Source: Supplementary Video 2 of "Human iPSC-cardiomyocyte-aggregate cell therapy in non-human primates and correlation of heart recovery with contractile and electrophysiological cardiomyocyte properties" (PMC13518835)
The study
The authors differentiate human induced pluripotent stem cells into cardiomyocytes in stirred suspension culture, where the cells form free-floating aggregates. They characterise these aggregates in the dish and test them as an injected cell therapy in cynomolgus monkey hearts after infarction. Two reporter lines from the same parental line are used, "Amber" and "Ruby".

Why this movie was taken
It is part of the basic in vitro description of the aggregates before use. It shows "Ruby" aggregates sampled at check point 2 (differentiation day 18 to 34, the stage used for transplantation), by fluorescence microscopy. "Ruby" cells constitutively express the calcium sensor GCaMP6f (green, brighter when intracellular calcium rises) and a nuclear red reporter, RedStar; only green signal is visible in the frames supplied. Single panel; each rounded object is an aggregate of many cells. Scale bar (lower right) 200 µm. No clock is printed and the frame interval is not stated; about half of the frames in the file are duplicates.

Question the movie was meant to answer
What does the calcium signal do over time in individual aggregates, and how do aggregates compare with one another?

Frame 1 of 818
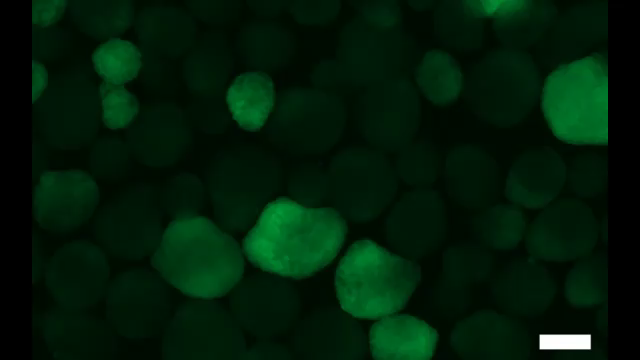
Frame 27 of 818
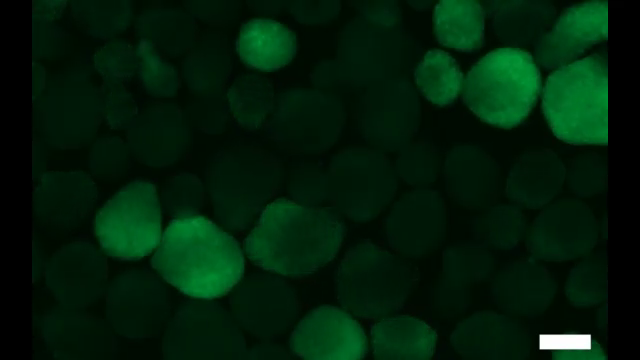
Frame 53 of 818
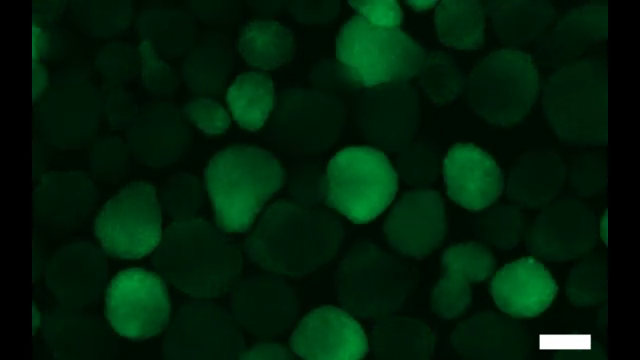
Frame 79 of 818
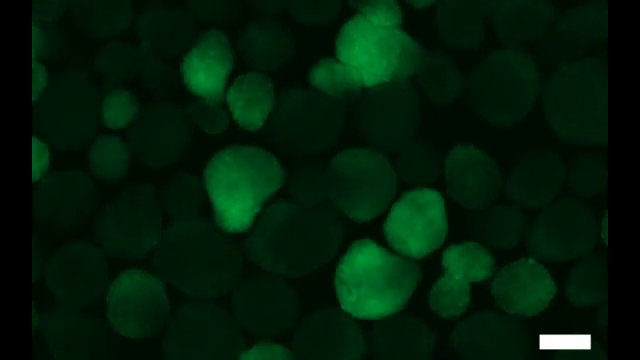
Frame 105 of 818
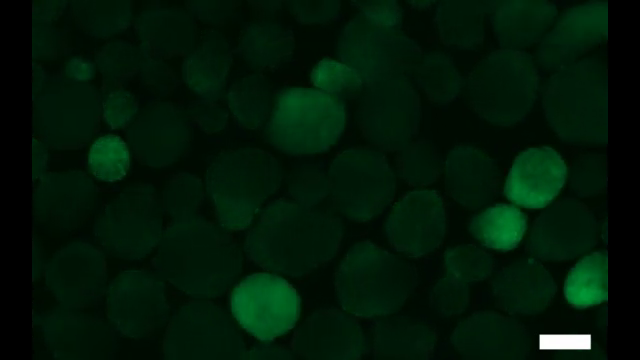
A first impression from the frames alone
Beat intervals jump in discrete steps while each transient keeps its length. Seen: the right-edge kymograph shows intervals of about 93 to 103 frames with one of about 132 (near frames 222 to 354). Along that line the long gap is dark, with no failed or partial event. Contact-sheet timing, coarse to about 10 frames, suggests other steppers: the round lower-left body mixes intervals near 100-110 with ones near 140-150, and the pear-shaped body goes from two near 155 to two near 205. The earlier pooled analysis placed intervals near multiples of about 50 frames. Known: intermittent exit block from a small pacemaker gives quantised pauses. Inference: a small hidden pacemaker in each aggregate may sometimes fail to capture the bulk. A shared unit across bodies would be odd and might instead point to a common periodic influence or to frame timing, although the steady notched body (84 to 87 frames) argues against timing.

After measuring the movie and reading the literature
Some heart-cell balls hop between beat gaps
In 8 of 15 testable lab-grown heart-cell aggregates in one movie, the time between calcium flashes falls into two separate groups rather than varying smoothly, while flash length barely changes; whether an internal pacemaker is being blocked was not tested.

What cannot be decided comes first. Exit block needs voltage or fast local imaging during long gaps, and hundreds of beats per aggregate; this file has neither. The test for whole-number multiples was run and is inconclusive: a free unit per body fits well, but fits as well after shifting each body's intervals at random.

What is seen is narrower than the first reader wrote. Among 51 aggregates, 15 had enough varied intervals to test. In 8 of these 15 the intervals between calcium flashes form two classes under every per-body null tried, uncorrected for 15 tests; 6 of the 8 have at least two intervals in each class. Examples are r8 (136, 99, 133, 97, 135, 96 frames) and p1 (106, 145, 145, 106, 145). The reader's headline body at the right edge does not pass alone, since it has one long gap, nor does its left neighbour; the lower-left BL2 does, just. One body, m1, slows smoothly instead. Flash width varies about 1% while intervals vary about 17% in 23 measured bodies, with a slight negative link between them. Steady neighbours rule out frame timing.

Across bodies the classes align near 2 and 3 times 47 frames, beyond offset and scaling nulls. This comes from gaps below 160 frames; longer gaps show no lattice. Ratios in precise bodies are 1.36 to 1.39, and 1.60 in n1, rather than 1.5. The aggregates share no clock, though a simulated one is detected, and touching aggregates show no significant triggering.

Three causes remain open: exit block from a private pacemaking site (35%), a bulk oscillator reset by each beat (32%), and two foci or a bistable rate (20%). Ruby's weak sodium current makes block plausible. Against it are the missing negative serial correlation, inconsistent initiation maps in r8, r5 and other steppers, and no clear local flash in long gaps, in a test of low sensitivity.

In the text, supplement passages and Figs S1 and S8 that I opened, the paper reports only that aggregates flash. The Amber clip is looped and cannot test repetition. The nearest opened paper studies paced phase resetting in hiPSC spheroids. What may be new is the spontaneous two-class pattern in this one movie; the search was limited.

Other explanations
1. Bulk oscillator reset by each beat, firing on one subthreshold crest or the next: about 32%. For: classes with a free offset fit, residuals without negative serial correlation, no clear local flash. Against: alignment of classes across bodies would need shared cell properties. Untested: no voltage record.
2. Two foci or a bistable rate: about 20%. For: r8 nearly alternates and its activation map is inconsistent (r 0.13); the pooled pattern has only two clear peaks. Against: mid, bm and R_left keep one initiation side. Sampling of 2 frames limits the maps.
3. Neighbour contact: about 4%. Near-pair coincidence 0.073 against 0.070 by chance; lag counts within 12 frames 84 against 73 ± 8. A weak effect is not excluded.
4. Common external driver: under 3%. Common-clock coherence 0.495 against nulls 0.51 and 0.48; simulated driver 0.93. Absolute onset phase R 0.12.
5. Dropped, spliced or duplicated frames: under 2%.
6. Chance grouping: about 4% for the set of 15, but quite possible for single bodies with one long gap such as R_edge, LL and lowL.

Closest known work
Nearest opened: PMC12900431 (passages). Same: hiPSC cardiac spheroids, N:M rhythms and blocked beats from a clock plus refractoriness. Differs: optogenetic pacing and patient ECG, not spontaneous beating. Left as new: spontaneous two-class intervals with near-constant calcium transients in 8 of 15 testable unpaced aggregates.
Other passages opened: PMC8178324, interval mean and CV of hES cardiomyocyte clusters, no classes in the passages read. PMC6773847, beat rate variability; term search gave nothing relevant. PMC8802108, counts of extreme intervals under aminophylline. PMC6864514, source-sink mismatch in TBX18 spheroids. PMC10915086, stem-cell pacemaker cells on electrodes, nothing relevant in passages.
Not opened: PMC4722014 (abstract), patient exit block with long intervals twice the short; PMC8920264 (opening), pacemaker translocation in monolayers.
The search matches titles and abstracts of open papers only; older work on cardiac aggregates was not covered.

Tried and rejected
- Integer multiples with own unit per body: first looked decisive (sum R 15.2, null max 10.9-11.4); rejected as proof because offset intervals score the same.
- Class intercepts: median 5 frames but spread from -24 to 29, so they do not pin an integer rule.
- Common clock: rejected, with working positive control.
- Neighbour triggering: no significant excess.
- Local flash in long gaps: none clear, low sensitivity, no positive control in this test.
- Lattice above 160 frames: absent.
- Amber contraction rhythm: unusable because looped.
- Seconds: not computed; the rate of this file is unknown.

